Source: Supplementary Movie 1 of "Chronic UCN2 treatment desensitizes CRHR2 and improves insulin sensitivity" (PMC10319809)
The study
The authors compare short and long exposure to UCN2, a peptide ligand of the G protein-coupled receptor CRHR2, in mice, isolated muscle and cultured cells, and examine effects on glucose handling and receptor signalling.

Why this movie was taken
It is part of the tests of what happens to the receptor and its ligand after UCN2 is added. Live HEK293 cells transfected with human CRHR2 (transient transfection, so expression may vary between cells) are treated with fluorescent UCN2 (FAM-UCN2) and filmed by confocal microscopy over 24 h. Single panel. Blue: Hoechst, nuclei. Red: LysoTracker, acidic compartments. Green: FAM-UCN2. Scale bar 10 µm. No clock is printed; the frame interval and peptide concentration for the movie are not stated. Movie 2 has the same description; companion movies show untransfected cells with FAM-UCN2 and transfected cells with saline.

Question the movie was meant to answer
Where is the green peptide relative to the cells and the red-stained compartments, and does its distribution change over time?

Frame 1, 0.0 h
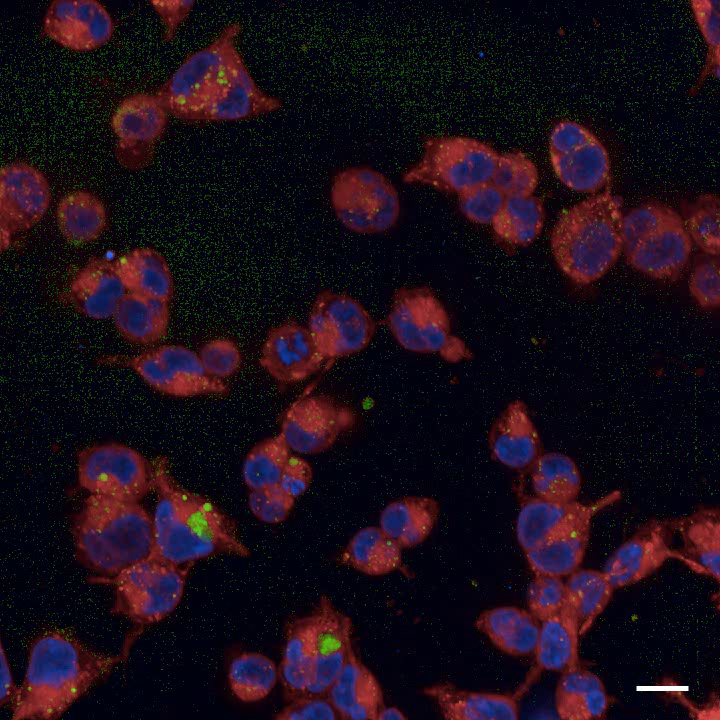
These HEK293 cells carry human CRHR2, a receptor that normally couples mainly to Gs and raises cAMP when UCN2 binds. In many such receptors, sustained agonist leads to phosphorylation, arrestin binding and endocytosis; receptor and ligand are then sorted for recycling or for degradation in lysosomes. The experiment follows the peptide through this process. FAM-UCN2 reports the ligand, not the receptor or its signalling, and LysoTracker marks acidic endosomes and lysosomes.

At this first time point, the cells have not yet gathered peptide at their surfaces: no rim outlines the plasma membrane. Many nevertheless hold small FAM-channel puncta, and two carry large, bright clusters beside their nuclei, where late endosomes and lysosomes often gather. Some transfected cells in the saline movie carry similar clusters without any peptide, so these are most simply autofluorescence; early uptake of peptide is possible but not needed. A faint, uneven speckle between cells is probably free peptide, because the saline movie has almost none.

LysoTracker labels puncta over a diffuse cytoplasmic haze, so overlap is suggestive only; fluorescein also dims in acid, which could hide lysosomal peptide. The culture looks viable, with mostly intact nuclei and one round cell with condensed chromosomes, apparently in mitosis.

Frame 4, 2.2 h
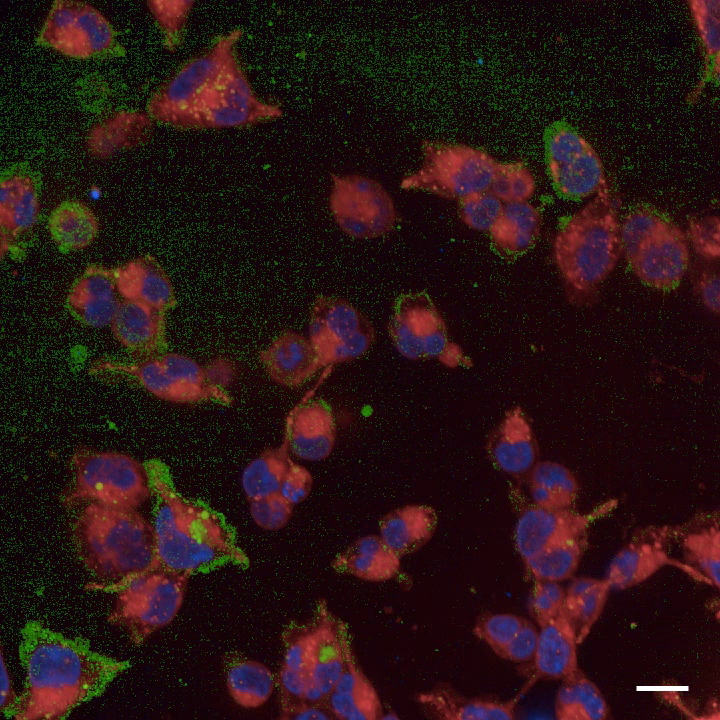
FAM-UCN2 is now collecting at the cell surface. By 1.5 h the medium signal has risen sharply and peptide edges several cells; by 2.2 h those rims are denser although the medium haze is already falling. The 0.8 h image repeats the first, so the peptide reached the cells at some point before 1.5 h. The strongest cells carry broad, ragged bands along their margins and protrusions, while touching neighbours remain almost bare. All share the same medium, and untransfected cells in the companion movie, bathed in at least as strong a haze, form no such coats. This fits binding to CRHR2 in the cells that express most of it. Small cell-free patches also label, so some peptide sticks non-specifically.

The bands lie mostly outside the LysoTracker-rich cytoplasm, with no clear new peptide puncta there, so surface accumulation currently outpaces any visible uptake. Acid-dimmed or slow internalisation remains possible.

The bright perinuclear clusters came before the rims and have not grown, so they are unlikely to be peptide arriving from this surface pool.

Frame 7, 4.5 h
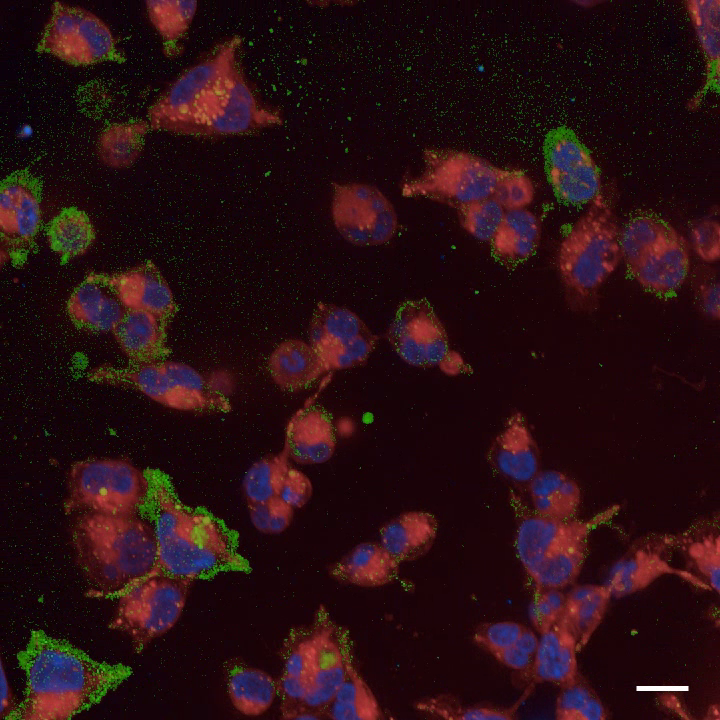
CRHR2-transfected cells are holding FAM-UCN2 at their surfaces while the signal in the medium falls. The medium haze drops sharply by 3.0 h and keeps fading to 4.5 h, yet the ragged bands on the strongest cells stay bright and become slightly denser, and the small round cell at the culture's edge gains a fuller coat. Bleaching or a simple drop in detection should dim both pools, so bound peptide is probably retained by slow dissociation from the receptor or by sticking to the membrane or substrate. Haze also disappears over untransfected cells, which gain no coat, so its fall does not require CRHR2; adsorption to plastic, settling or proteolysis could each contribute.

The coats on the strongest cells do not thin, and the perinuclear clusters barely change. Many agonist-occupied GPCRs internalise within minutes; here, net clearance from the surface is slow, or recycling and new receptor delivery offset endocytosis. Weakly labelled neighbours stay weak, consistent with differing receptor levels. Most LysoTracker-rich cytoplasm gains no peptide, but the large binucleate cell, which has little coat, already shows a cluster of puncta overlapping LysoTracker beside its nuclei. It held FAM-channel puncta before the rims formed, so their origin is uncertain.

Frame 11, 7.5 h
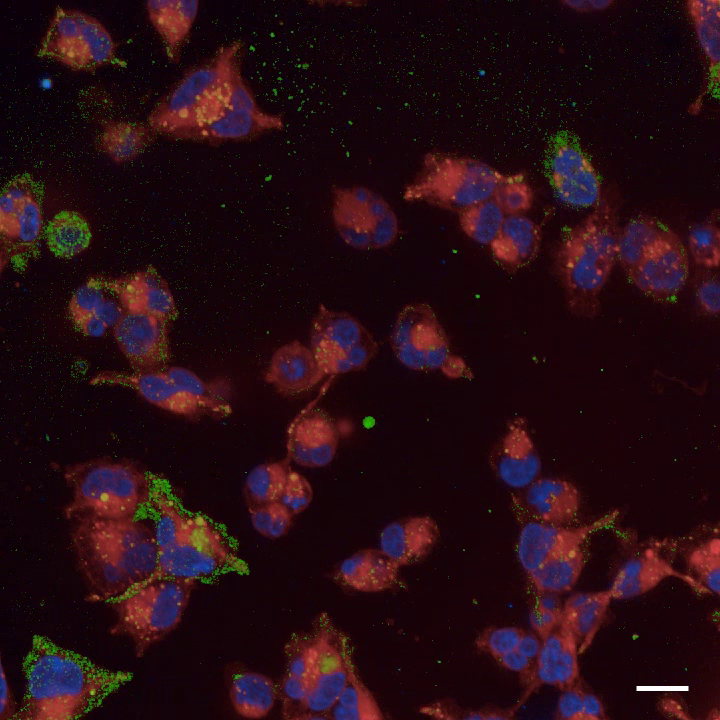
The CRHR2-transfected cells are now losing FAM-UCN2 from their surfaces, while peptide signal becomes clearer inside some of them. The thick coats on the strongest cells break into sparser grains, most visibly by 7.5 h, and the thin rims on weaker cells nearly vanish. Over the same hours, discrete puncta carrying both peptide and LysoTracker signal become more distinct beside the nuclei, notably in the large binucleate cell and in several weakly coated cells. This fits slow endocytosis and delivery to acidic late endosomes or lysosomes, so the surface retention I described at 4.5 h was temporary.

The gain inside is modest, and no punctum can be traced from membrane to lysosome. Peptide may also be dissociating into the depleted medium, being proteolysed or bleaching, and rising autofluorescence could mimic uptake. Acid quenching would hide some delivered peptide. The small round cell keeps much of its coat, so clearance differs between cells.

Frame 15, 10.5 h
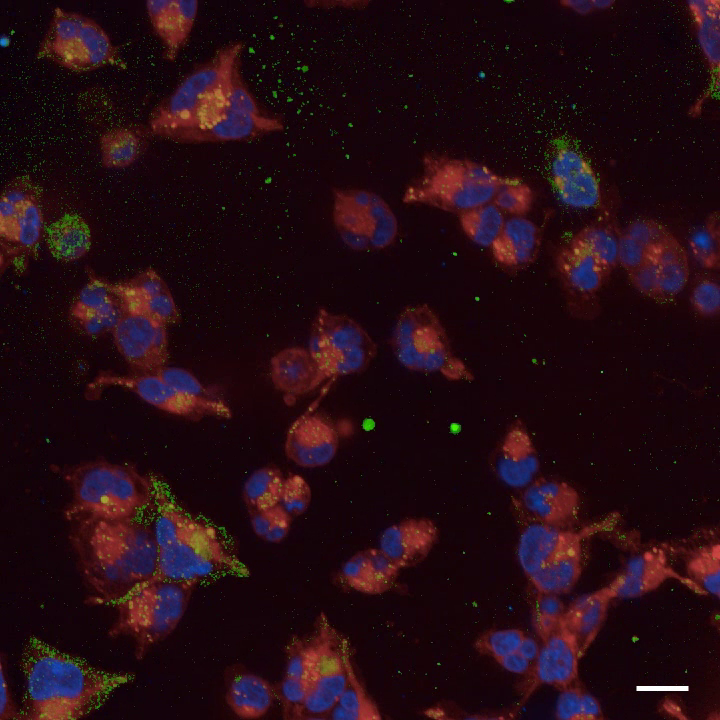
CRHR2-transfected cells continue to shift from surface-held to internal FAM-UCN2, gradually and without a distinct burst of uptake. Coats on the strongest cells thin into separated grains, and the small round cell that had kept its coat is now losing it too, so it was delayed rather than exempt. Meanwhile, puncta with both peptide and LysoTracker signal become clearer beside nuclei in the large binucleate cell, the spindle-shaped cell and several clustered cells. This fits continuing endocytosis and accumulation in acidic late endosomes or lysosomes.

Bright specks stuck between cells persist, so a general loss of detection is unlikely to explain the thinning alone, although saturated specks could hide some dimming. Yet a faint cell-free patch also fades, suggesting that dissociation, proteolysis or bleaching removes some peptide without uptake.

Puncta also sharpen in cells that never had thick coats. Those cells may internalise peptide faster than it accumulates outside, but receptor-independent uptake or autofluorescence remains possible. The older perinuclear clusters still do not grow.

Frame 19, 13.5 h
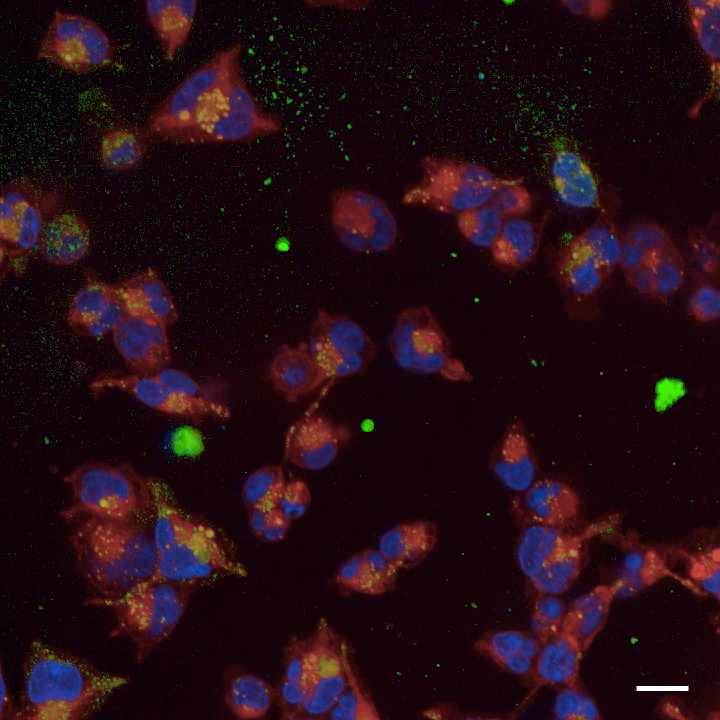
CRHR2-transfected cells keep clearing FAM-UCN2 from their surfaces while internal peptide becomes more concentrated. The coats on the two strongest cells thin from dense grains to sparse traces, and the small round cell loses most of its remaining coat. Peptide puncta beside the nuclei of the binucleate cell and several clustered cells meanwhile grow fuller and overlap LysoTracker. No burst of uptake occurs, so slow endocytosis with accumulation in late endosomes or lysosomes, perhaps as these fuse, remains the best reading. Signal that survives there despite acid dimming of fluorescein could be intact peptide or dye-bearing fragments. Cells in the saline movie show far fewer such puncta at this age, so autofluorescence alone is a poor explanation.

Faint background speckle rises at 11.2 h near the coated and upper cells, but the LysoTracker background darkens at the same step, so a detection change is as likely as peptide returning to the medium.

Large bright bodies appear abruptly between cells, one with a Hoechst-stained edge. They are probably drifting dead cells or aggregates, not local uptake; untransfected cells gain one too. Another bright body moves and then disappears, so not all bright specks between cells are fixed.

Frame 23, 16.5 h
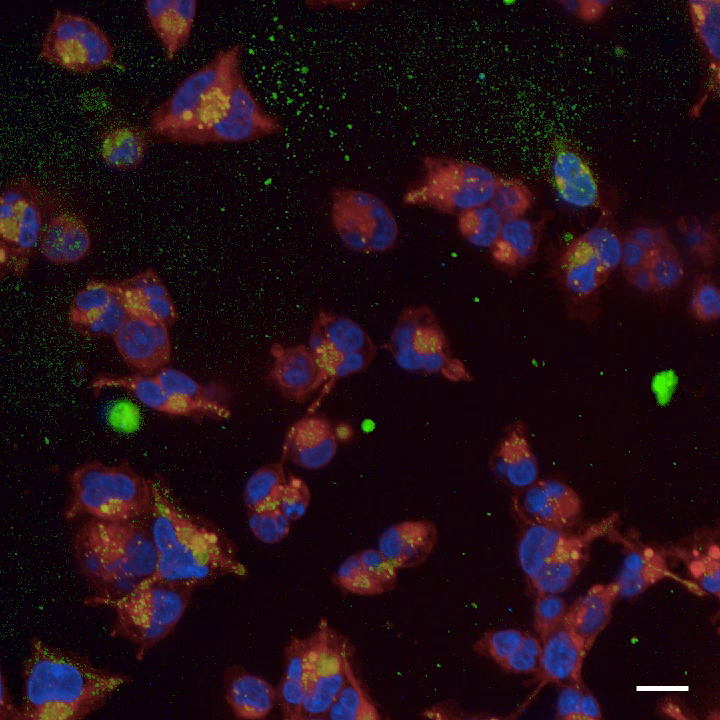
The CRHR2-transfected cells now hold their clearest FAM-UCN2 signal in perinuclear acidic compartments, and the shift from the surface is slowing. The small round cell loses more of its coat, leaving scattered grains, while sparse peptide persists along the margins of the two strongest cells and thins little. Inside the binucleate cell and the upper-left cell of the small cluster, puncta overlapping LysoTracker draw into tighter groups beside the nuclei. This probably reflects late endosomes and lysosomes gathering or fusing around retained peptide or dye-bearing fragments. Puncta also line the spindle-shaped cell's protrusions, so not all these compartments are central.

Medium speckle stays low until 15.8 h, then jumps at 16.5 h as the LysoTracker background darkens. A detection or focus change could explain this, so it is weak evidence for peptide returning to the medium.

The Hoechst-edged body drifts past the spindle-shaped cell without visible uptake, supporting a loose dead cell or debris.

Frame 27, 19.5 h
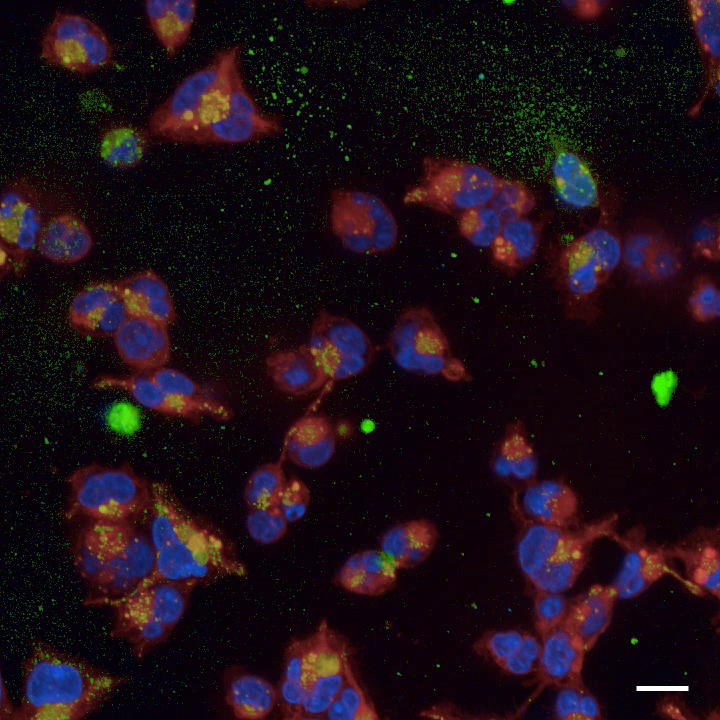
The CRHR2-transfected cells are still filling acidic compartments with FAM-UCN2, although their surfaces have little left to give. Perinuclear puncta that overlap LysoTracker cover more of the cytoplasm by 19.5 h (about 16 to 23%), and this holds when times with similar background are compared. The small cluster and the most mature perinuclear group in the large binucleate cell change little, so individual cells reach their limit at different times. Sparse peptide persists along the margins of the two strongest cells. Continued endocytosis of the remaining peptide could feed the gain; less acid quenching in ageing lysosomes could mimic it.

Peptide also builds up steadily where two touching cells meet. LysoTracker-overlapping puncta had converged there by 15 h, and now signal with little LysoTracker joins them. It may sit in the cleft between the cells or in a non-acidic compartment; recycled peptide or captured debris could look the same.

A small round cell beside the large binucleate cell gains FAM signal as its LysoTracker staining fades, probably because it is losing acidity or dying.

Medium speckle falls at 17.2 h and returns by 18.0 h, again as the LysoTracker background darkens. That reversal favours a detection or focus change over peptide release.

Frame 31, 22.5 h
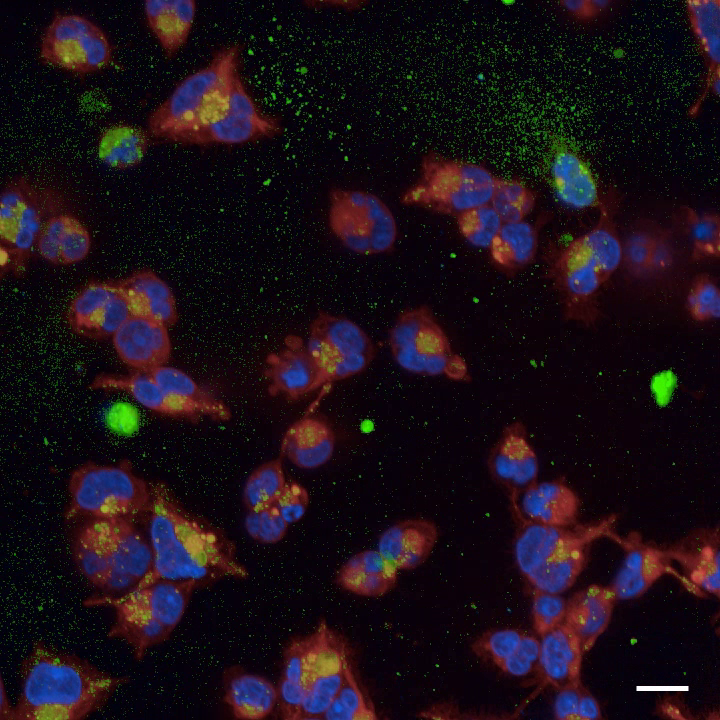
The CRHR2-transfected cells are now filling more slowly: FAM-UCN2 stays concentrated in perinuclear puncta overlapping LysoTracker, with a small further gain across the culture and little change in the small cluster. Slow clearance continues outside. The coated cell nearest the culture's lower edge loses about half its remaining marginal grains, while the other strongest cell changes little, and a weakly coated round cell shows less scattered peptide and clearer puncta that overlap LysoTracker. Both losses fit residual endocytosis, although shedding or proteolysis could also thin the coats. The lasting internal signal could be intact peptide or poorly cleared dye-bearing fragments.

Peptide between the two touching cells continues to build, and most of the increase overlaps LysoTracker. It may be entering acidic compartments, but a shift in cell overlap could look the same.

The cell with condensed chromosomes at 0.0 h never divides. It has stayed round and put out small, transient blebs since about 5-6 h; now, from 19.5 to 21.0 h, the blebs become numerous around a compact, brighter nucleus. A prolonged mitotic arrest ending in early apoptosis is likely, but a single death says nothing about UCN2 toxicity. Medium speckle again dips and returns as the LysoTracker background darkens, supporting a detection change.

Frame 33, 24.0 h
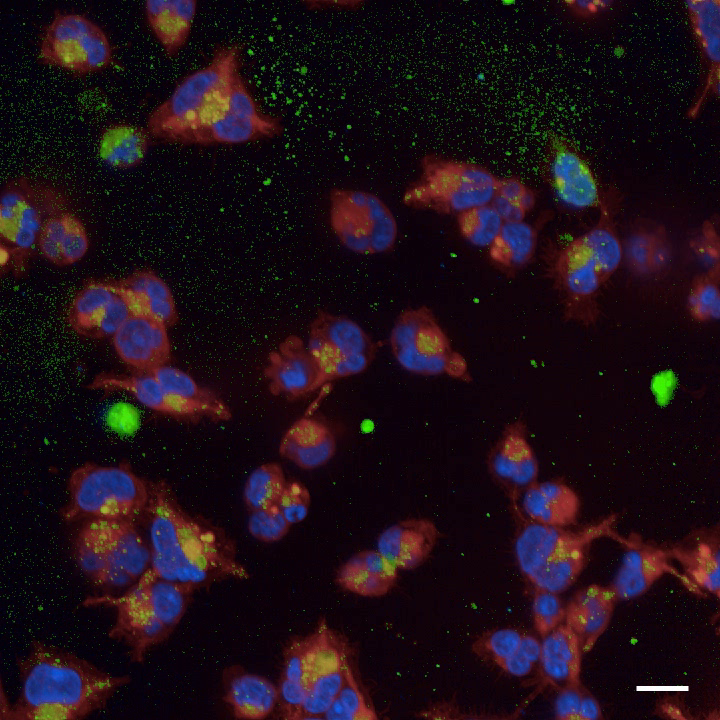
The CRHR2-transfected cells end the movie with little net change: over the last 1.5 h, perinuclear FAM-UCN2 clusters overlapping LysoTracker hold steady in the large binucleate cell and the small cluster, and sparse marginal grains persist on the strongest cells. Delivery and loss are therefore either both slow or balanced. Peptide between the two touching cells also remains, mostly overlapping LysoTracker.

The medium speckle thins again at 24.0 h as the LysoTracker background brightens, the same reciprocal flicker as before, so this is not evidence of late uptake.

The blebbing cell keeps its compact nucleus and lobed surface without breaking up, so early apoptosis remains likely but unproven. Two other small cells carry FAM signal across their nuclei. One has almost no LysoTracker left and may be dying and taking up peptide non-specifically. The other had a thick coat early and still holds puncta that overlap LysoTracker, so it fits CRHR2 uptake, whatever its present health.

Overall, the main peptide signal shifts from surface to acidic compartments over hours. Untransfected cells given the peptide form no coats and end with only faint internal signal, which supports receptor dependence. Whether CRHR2 travels with the peptide, or still signals, is not shown.

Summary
CRHR2 is a G protein-coupled receptor that binds UCN2 at the cell surface. Many such receptors are endocytosed after binding agonist, and their ligand is recycled or sent to lysosomes. Here, HEK293 cells have internal FAM-channel signal at 0.0 h but no surface rims; cells given only saline show similar clusters, so some is probably autofluorescence. Peptide edges several cells by 1.5 h and forms thick, patchy coats on a few by 2.2–4.5 h, fitting variable receptor expression. From 7.5 to 13.5 h the coats thin while perinuclear puncta overlapping LysoTracker fill; a large binucleate cell shows such puncta by 4.5 h. Filling continues after most of the coat has gone, with overlapping signal in about 10% of the cytoplasm at 13.5 h, 23% at 19.5 h and 24–28% by the end, slowing after about 20 h. Sparse grains remain on the strongest cells. Slow endocytosis into late endosomes and lysosomes explains this best, although dissociation, proteolysis or bleaching may also remove surface peptide. CRHR2 itself and its signalling are not visible.

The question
The peptide's distribution does change: FAM-UCN2 goes from mainly cell margins, outside most LysoTracker signal (2.2–4.5 h), to mainly perinuclear, LysoTracker-overlapping puncta (13.5–24.0 h). The 4.5 h and 13.5 h frames show the contrast best, and 19.5 h and 24.0 h show that it lasts. The second movie of transfected cells repeats the sequence, with internal signal still rising at the end. Untransfected cells form no coats and gain only faint late puncta, which supports receptor dependence. Saline-treated cells form no coats either, but also gain a few puncta late, so a small part of the internal signal is not peptide. The movies answer the descriptive question clearly at the level of populations, but the mechanism only partly: no punctum was traced from membrane to lysosome, and overlap at this resolution does not prove a shared compartment.

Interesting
1. Cells without thick coats, such as the large binucleate cell, still fill with puncta. Untransfected cells hardly do, so these cells may express modest CRHR2 and internalise peptide as fast as it binds; transfection-related autofluorescence could add to it. The pattern is clear, the cause uncertain. Tagged CRHR2, excess unlabelled UCN2 and dynamin inhibition would separate these.

2. FAM signal in LysoTracker-positive clusters not only persists but grows from 13.5 h onward, although acid dims fluorescein and the visible coats are largely gone. Peptide or dye fragments may resist clearance while uptake continues, or lysosomes may lose acidity and unmask the dye. I am fairly sure of the growth only. A pH-insensitive dye, ratiometric lysosomal pH and mass spectrometry of the peptide would help.

3. The apparently mitotic cell at 0.0 h is the cell that blebs: it stays round without dividing, shows small blebs from about 5–6 h and blebs heavily around a compact nucleus from about 20 h. Mitotic arrest followed by death, perhaps from Hoechst and light exposure, is possible, but this is one cell. A caspase reporter and controls without Hoechst or with less light could test it.

